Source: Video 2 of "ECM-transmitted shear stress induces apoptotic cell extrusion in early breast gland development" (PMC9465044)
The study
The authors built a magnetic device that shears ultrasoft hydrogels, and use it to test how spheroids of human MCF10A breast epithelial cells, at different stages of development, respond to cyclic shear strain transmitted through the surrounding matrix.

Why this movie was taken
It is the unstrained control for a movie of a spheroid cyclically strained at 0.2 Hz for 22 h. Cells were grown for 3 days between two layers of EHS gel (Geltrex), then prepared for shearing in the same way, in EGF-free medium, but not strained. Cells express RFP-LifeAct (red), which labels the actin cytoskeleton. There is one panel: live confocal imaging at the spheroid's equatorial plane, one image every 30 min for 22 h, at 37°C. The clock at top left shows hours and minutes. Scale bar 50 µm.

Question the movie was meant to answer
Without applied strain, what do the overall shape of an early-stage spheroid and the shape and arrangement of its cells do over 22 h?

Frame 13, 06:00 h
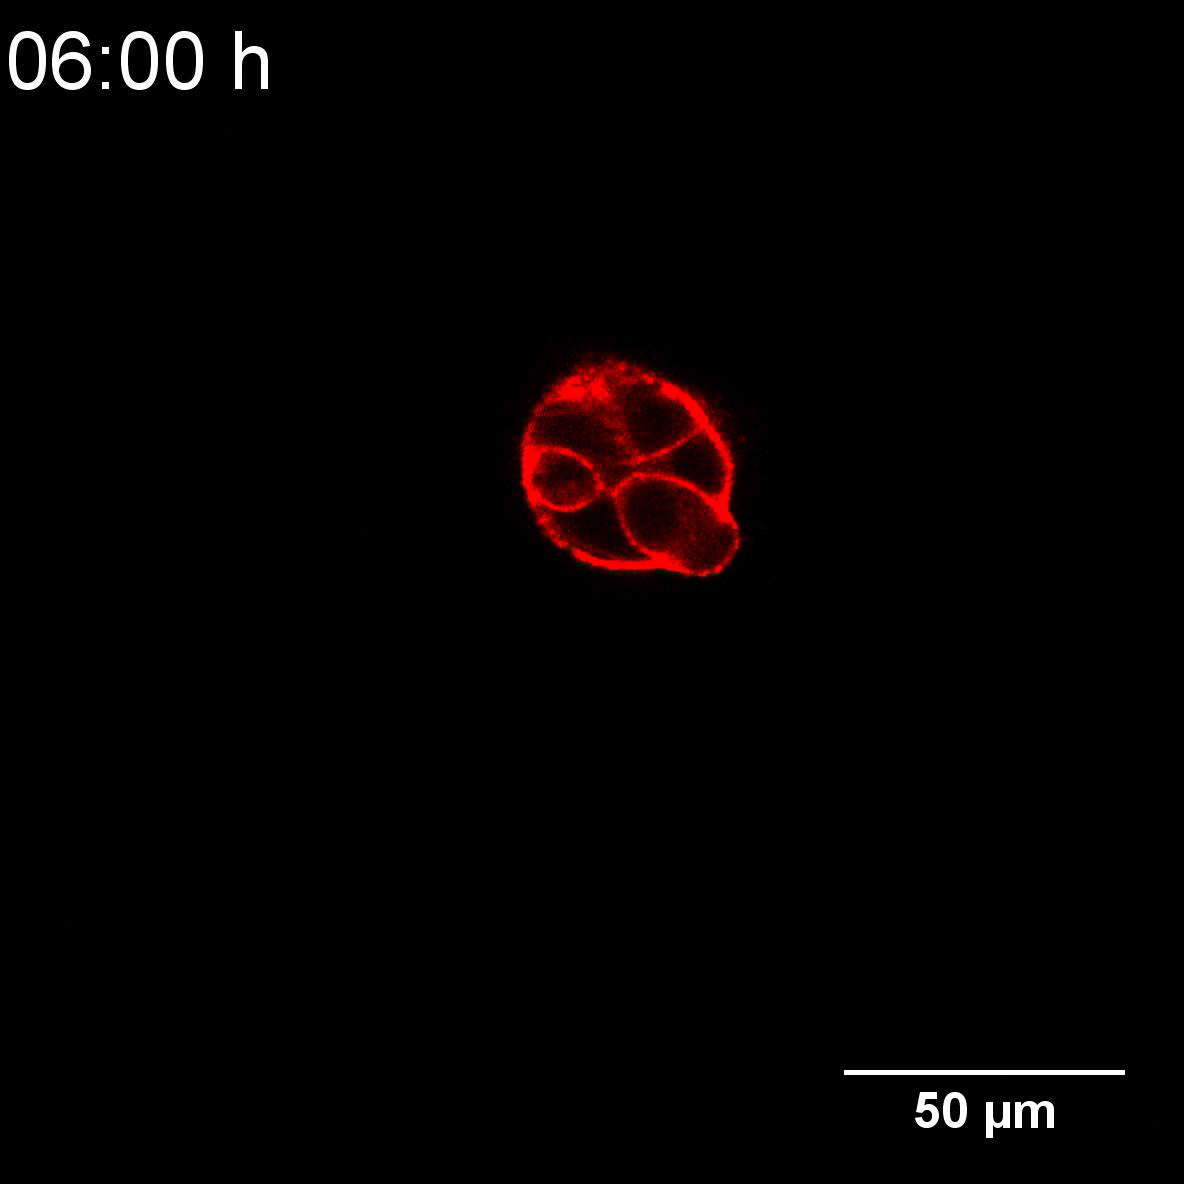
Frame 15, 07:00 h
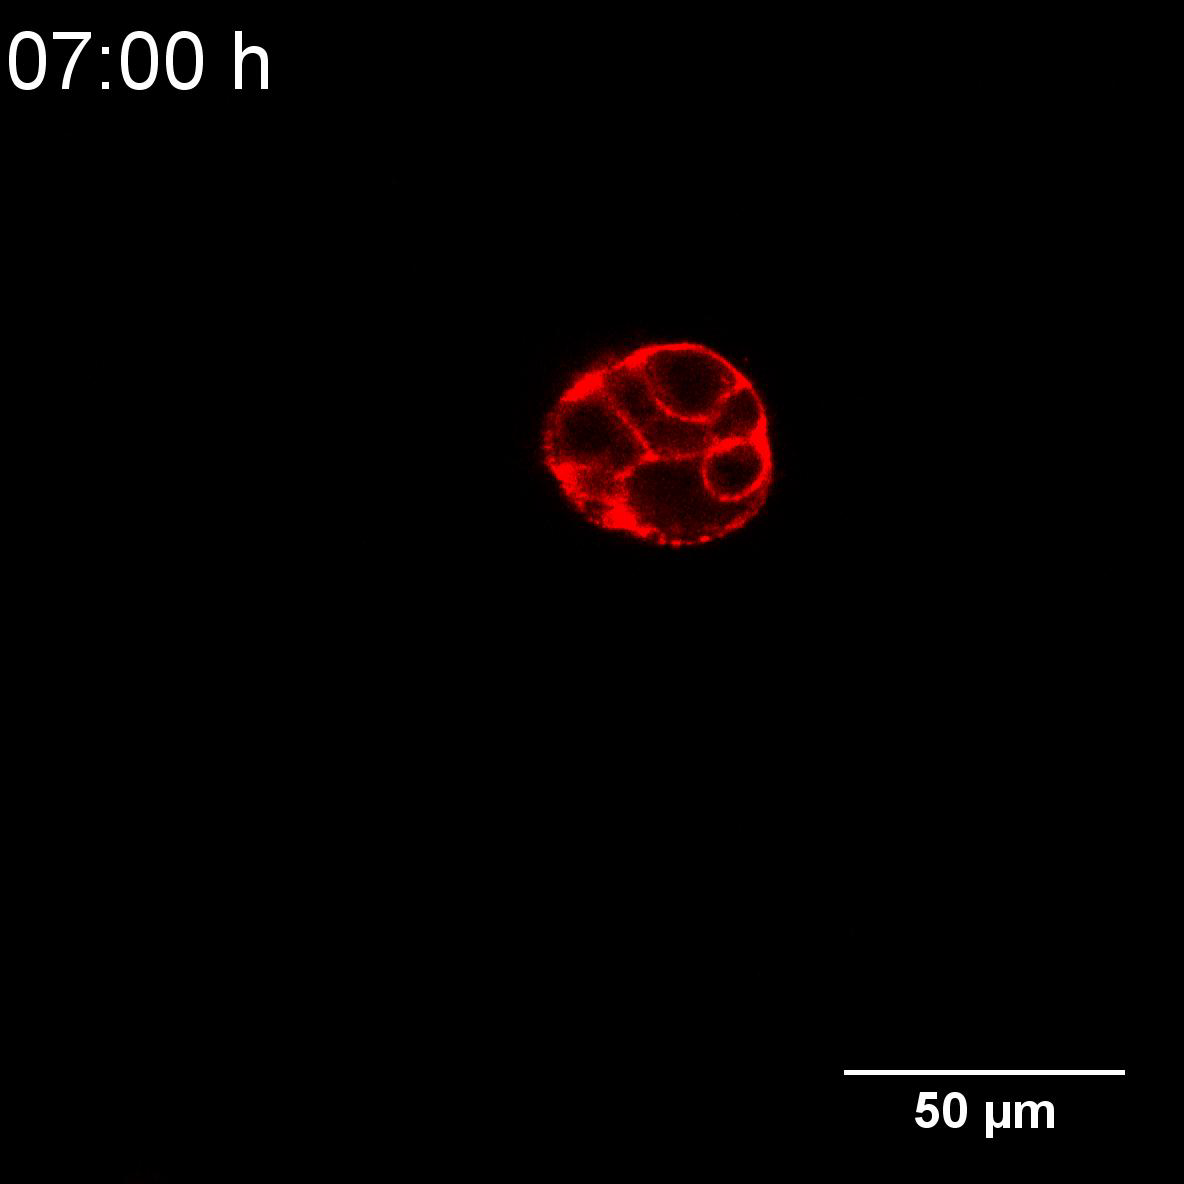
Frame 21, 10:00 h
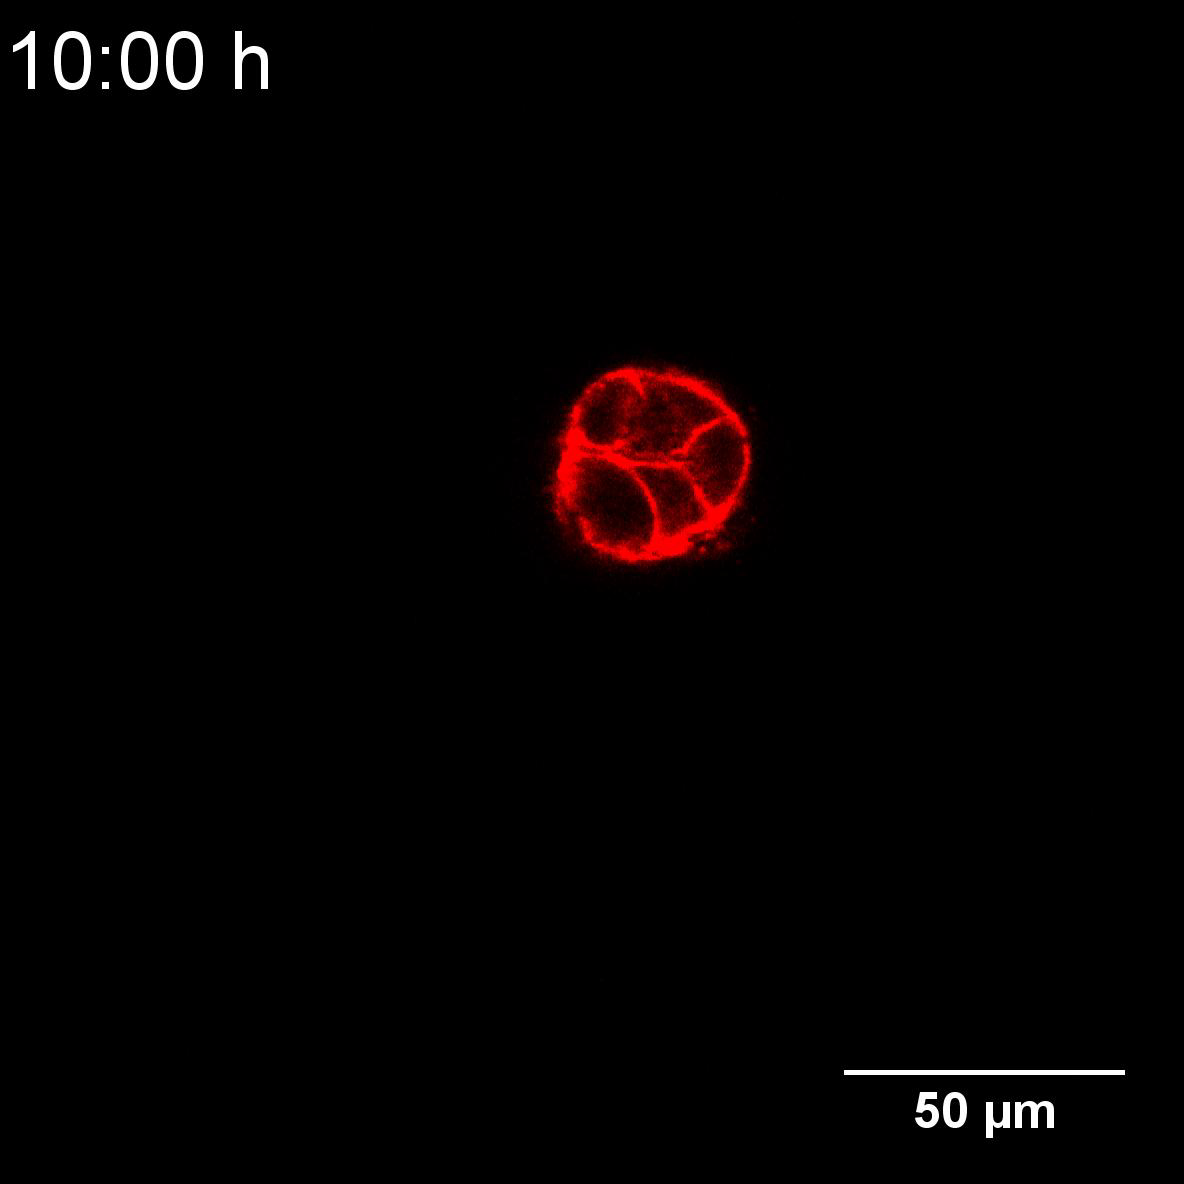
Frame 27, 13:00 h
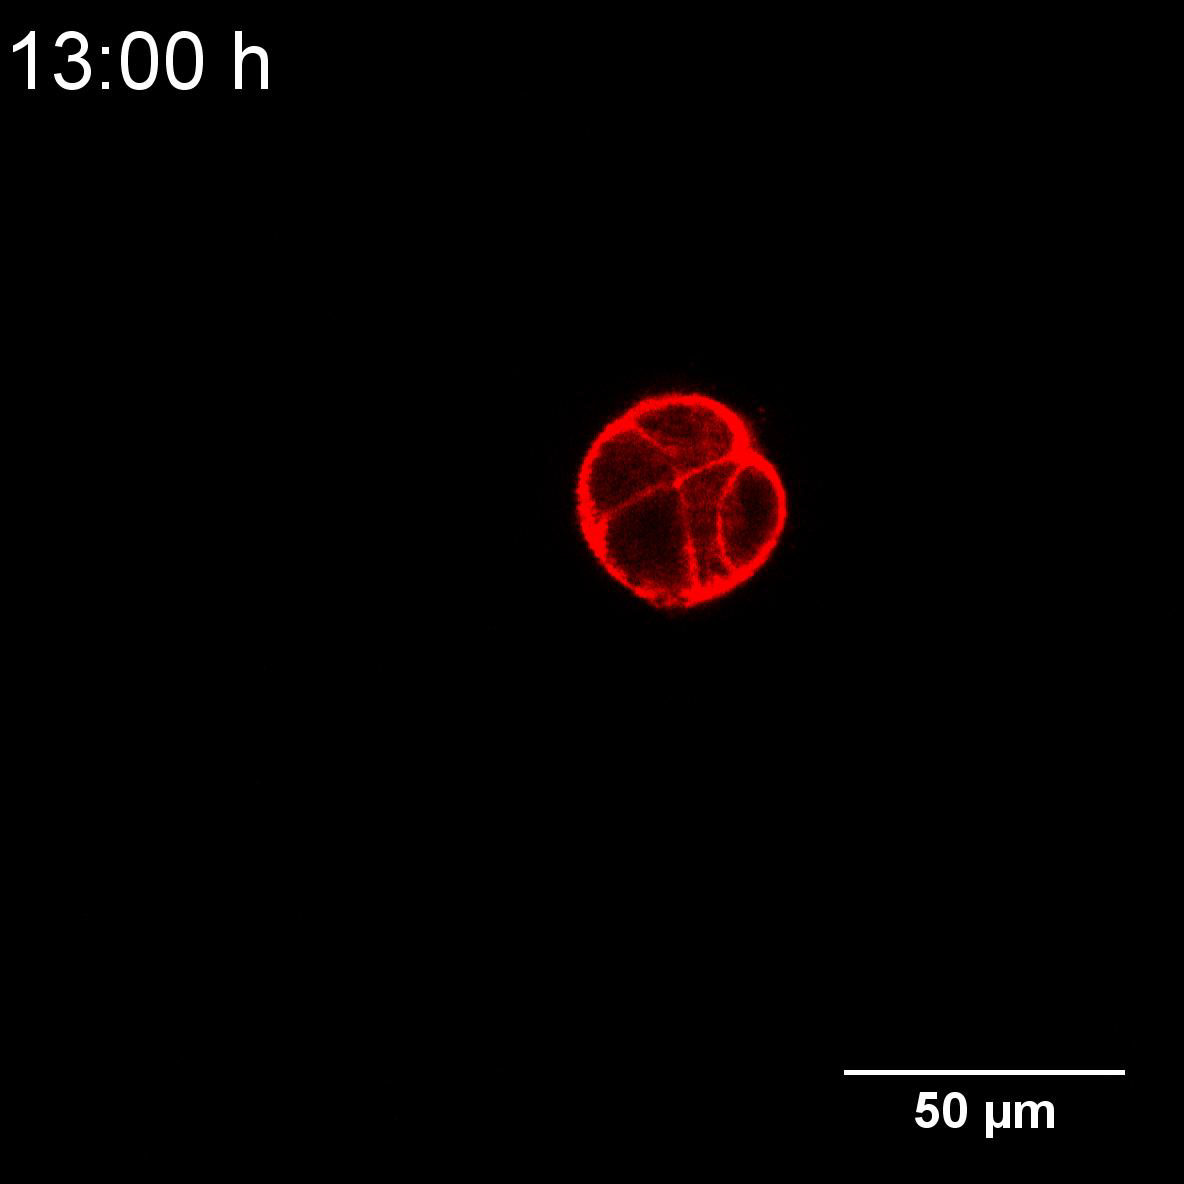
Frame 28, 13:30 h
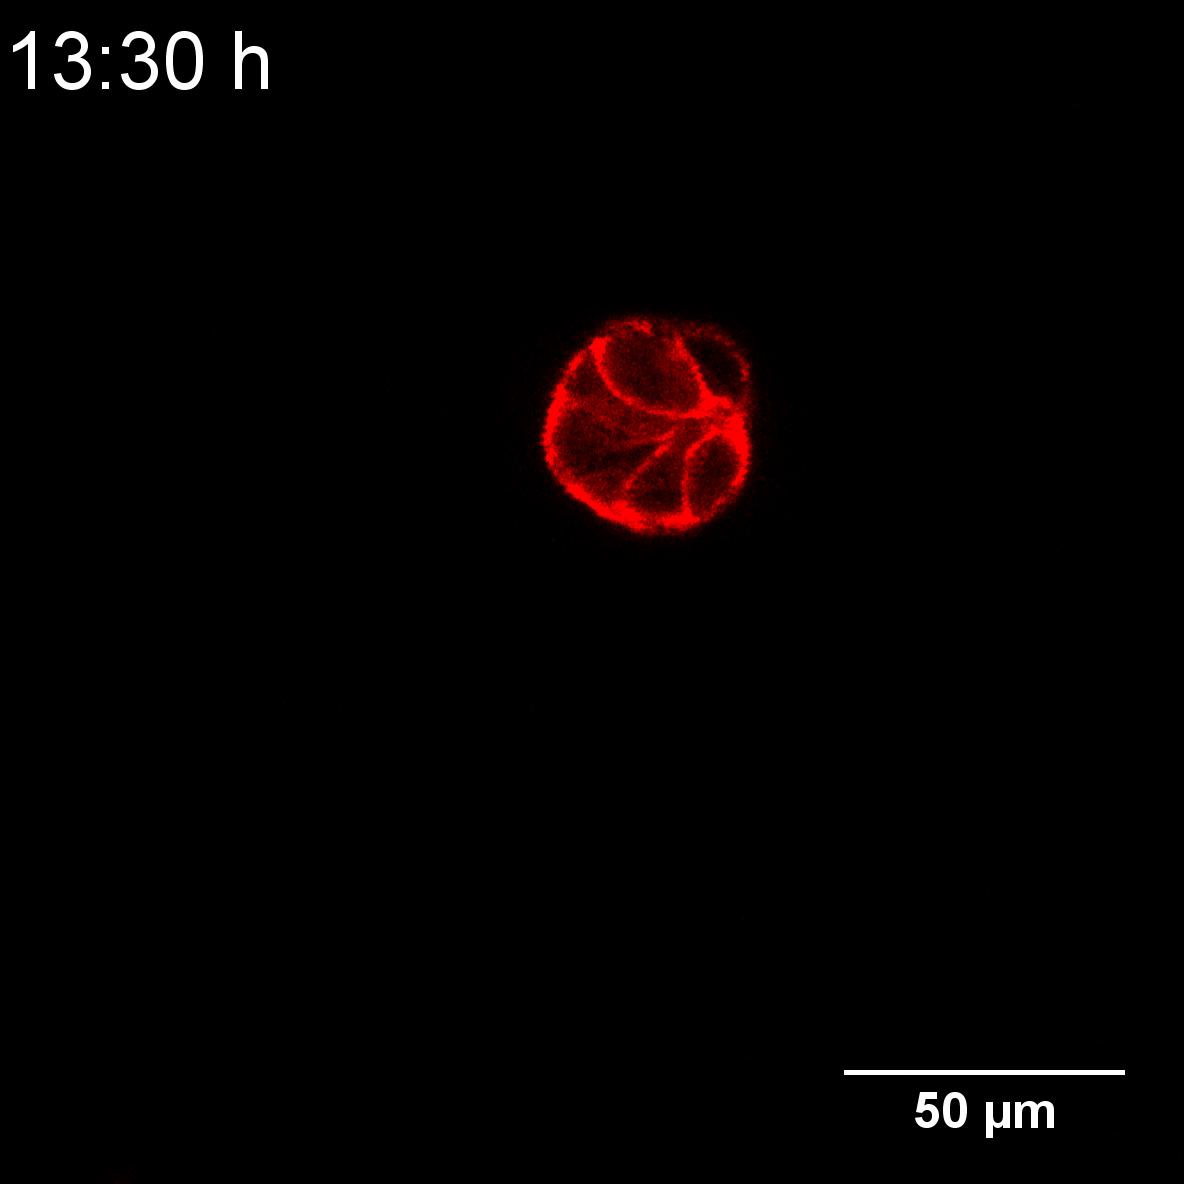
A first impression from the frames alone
A straight, actin-rich flank and a long axis seem fixed in the gel while the cells turn past them. Seen: the lower-left edge is flattened or lined by a smooth, thick actin band in many separate frames (08:30, 09:00, 15:00, 17:30-18:00, 20:00-22:00; weaker at 06:00-06:30). The late oval keeps roughly the same upper-left to lower-right axis from 19:30 to 21:30, and 15:00 has a similar axis. Cells are moving counterclockwise over much of this time, so a shape built into particular cells should have turned with them. Inference: the spheroid may sit in a non-round cavity or beside a stiffer region, an interface between the two gel layers, or matrix it has deposited, and each cell may flatten and reinforce its cortex as it passes. The notes attribute the flattening to uneven cortical tension. A fixed outside constraint is an alternative, and it matters for an unstrained control. Against it, the outline is round at 10:00, 13:00 and 16:00.

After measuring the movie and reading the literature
Oval breast-cell ball holds direction while cells circle
In one unstrained ball of breast cells, over the last six and a half hours, the slightly oval outline swung back and forth but ended pointing almost where it began while the cells inside circled through about half a turn; the supposed fixed, actin-rich flat side is absent for most of the movie, and whether the gel is responsible was not tested.

The tests that could show the gel holding this spheroid's shape (tracked beads, labelled basement membrane, z-stacks, more unstrained spheroids) cannot be run on these files, and most of the original claim did not survive those that could. Over all 44 usable frames the long axis has no preferred direction (R 0.10). The lower-left flank is not flat before 14:30 and never carries significantly more actin than the rest of the rim, although an added 25% brightening was detected. When the oval is strongest the opposite side is as flat, so there is a two-sided waist and not one wall.

One part remains, in one of three trackable stretches of one spheroid. Like other mammary acini, this spheroid rotates: the cells turn counterclockwise in 13 of 13 steps from 15:30 to 22:00, about 173 degrees. Local facets turn with them, 15.2 degrees per frame against 13.3. The overall oval does not: its net turn is 8 degrees and it lags the cells in 10 of 13 steps. The difference, -10.0 degrees per frame, has a block-bootstrap interval of -16.4 to -5.3, and a simulated oval carried by the cells with earlier jitter turns so little in only 0.8% of runs.

Several measurements speak against making more of this. At the highest threshold the interval includes the cell rate. In the two earlier stretches oval drift could not be told from cell rotation. Single oval steps swing between -30 and +31 degrees, so the outline is not rigidly fixed. The stretch was chosen after looking, and a random walk gives an equally steady window in 32% of runs.

What is seen, then, is an oval that is not simply carried round by its cells late in this movie. The cause is untested. I infer slow fluctuation in cell packing as likeliest. A matrix-held oval is possible, since a thin basement membrane exists at day 4 (Fig 5A), and in fly follicles basement-membrane stiffness sets shape independently of active rotation. But the axis earlier was different, and a blank frame with a jump in area just beforehand allows a changed optical section. The interface between gel layers is parallel to the image plane and is an unlikely cause.

The paper says unstrained controls did not change in morphology. Its Fig 6B and 6D include oval controls without comment, and it mentions neither rotation nor elongation. The only other movie is strained and cannot serve as a repeat.

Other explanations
1. Basement membrane or uneven gel holds an oval cavity (about 20%). For: late oval makes almost no net turn; thin collagen IV shell at day 4 (Fig 5A). Against: no such axis earlier; swings of up to 31 deg per frame; no matrix channel in the movie.
2. Change of optical section (about 15%). For: blank frame 30, then area jumps from 1306 to 1463 um2; single plane; lobes blur in frames 41-43. Against: smooth change over frames 38-45.
3. Oval carried by the cells, hidden by measurement noise (about 5%). For: interval at the highest threshold includes the cell rate. Against: the other two thresholds and the 0.8-1.6% null.
4. Interface between gel layers (below 3%): it is parallel to the image plane (Fig 4A).
5. Scan distortion (below 3%): zigzag edges in frames 23-29 and 38, but the axis differs between periods under the same optics.
6. Residual shear or creep of the gel after the lid was attached: not testable here, no bead data for this sample.

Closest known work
Nearest opened: PMC5503509 (passages read). In Drosophila follicles, patterned basement-membrane stiffness and not cell anisotropy sets the elongated shape, and arresting rotation leaves elongation normal. Same kind: outline set outside moving cells. Differs: insect follicle, more than 2-fold elongation, measured stiffness; here AR at most 1.38 and no stiffness data.
PMC4684506 (passages read): MCF10A acini are ellipsoidal with a supporting basement membrane at 13-24 days. Same cells; older; no cell-against-outline tracking in the passages read.
PMC12714399 (passages read): MDCK cysts; rotating and non-rotating cysts do not differ in circularity. Same collective rotation; long-axis direction not measured in the passages read.
PMC3538193 (Wang et al. 2013, rotation of mammary acini and laminin assembly): not in the open collection; title seen in the references of PMC4684506. PMC3277511: not available. PMC7961075 and PMC6659696: abstracts only.
Left as new: only the measurement, in one day-3 spheroid, that the oval made almost no net turn while facets and cells turned.

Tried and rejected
- Fixed axis from 06:00 onward: rejected.
- Actin-rich lower-left flank: no enrichment at four segmentation settings, with working positive controls. The bottom-sector excess (275 deg, block p 0.003-0.005) was found after looking and lies outside the claimed flank.
- One-sided wall: flattening is on both long sides.
- Late oval carried by the cells: rejected at two of three thresholds, not at the highest.
- The earlier independent-step interval for oval drift was replaced by a block bootstrap.
- Highest-threshold curvature p-values were discarded because some sectors were empty.
- Rotation steps across 13-14, 16-18, 27-29 and 31-32 were unreliable and not used.
- Harmonics in the earlier stretches were too weak at the highest threshold to use.

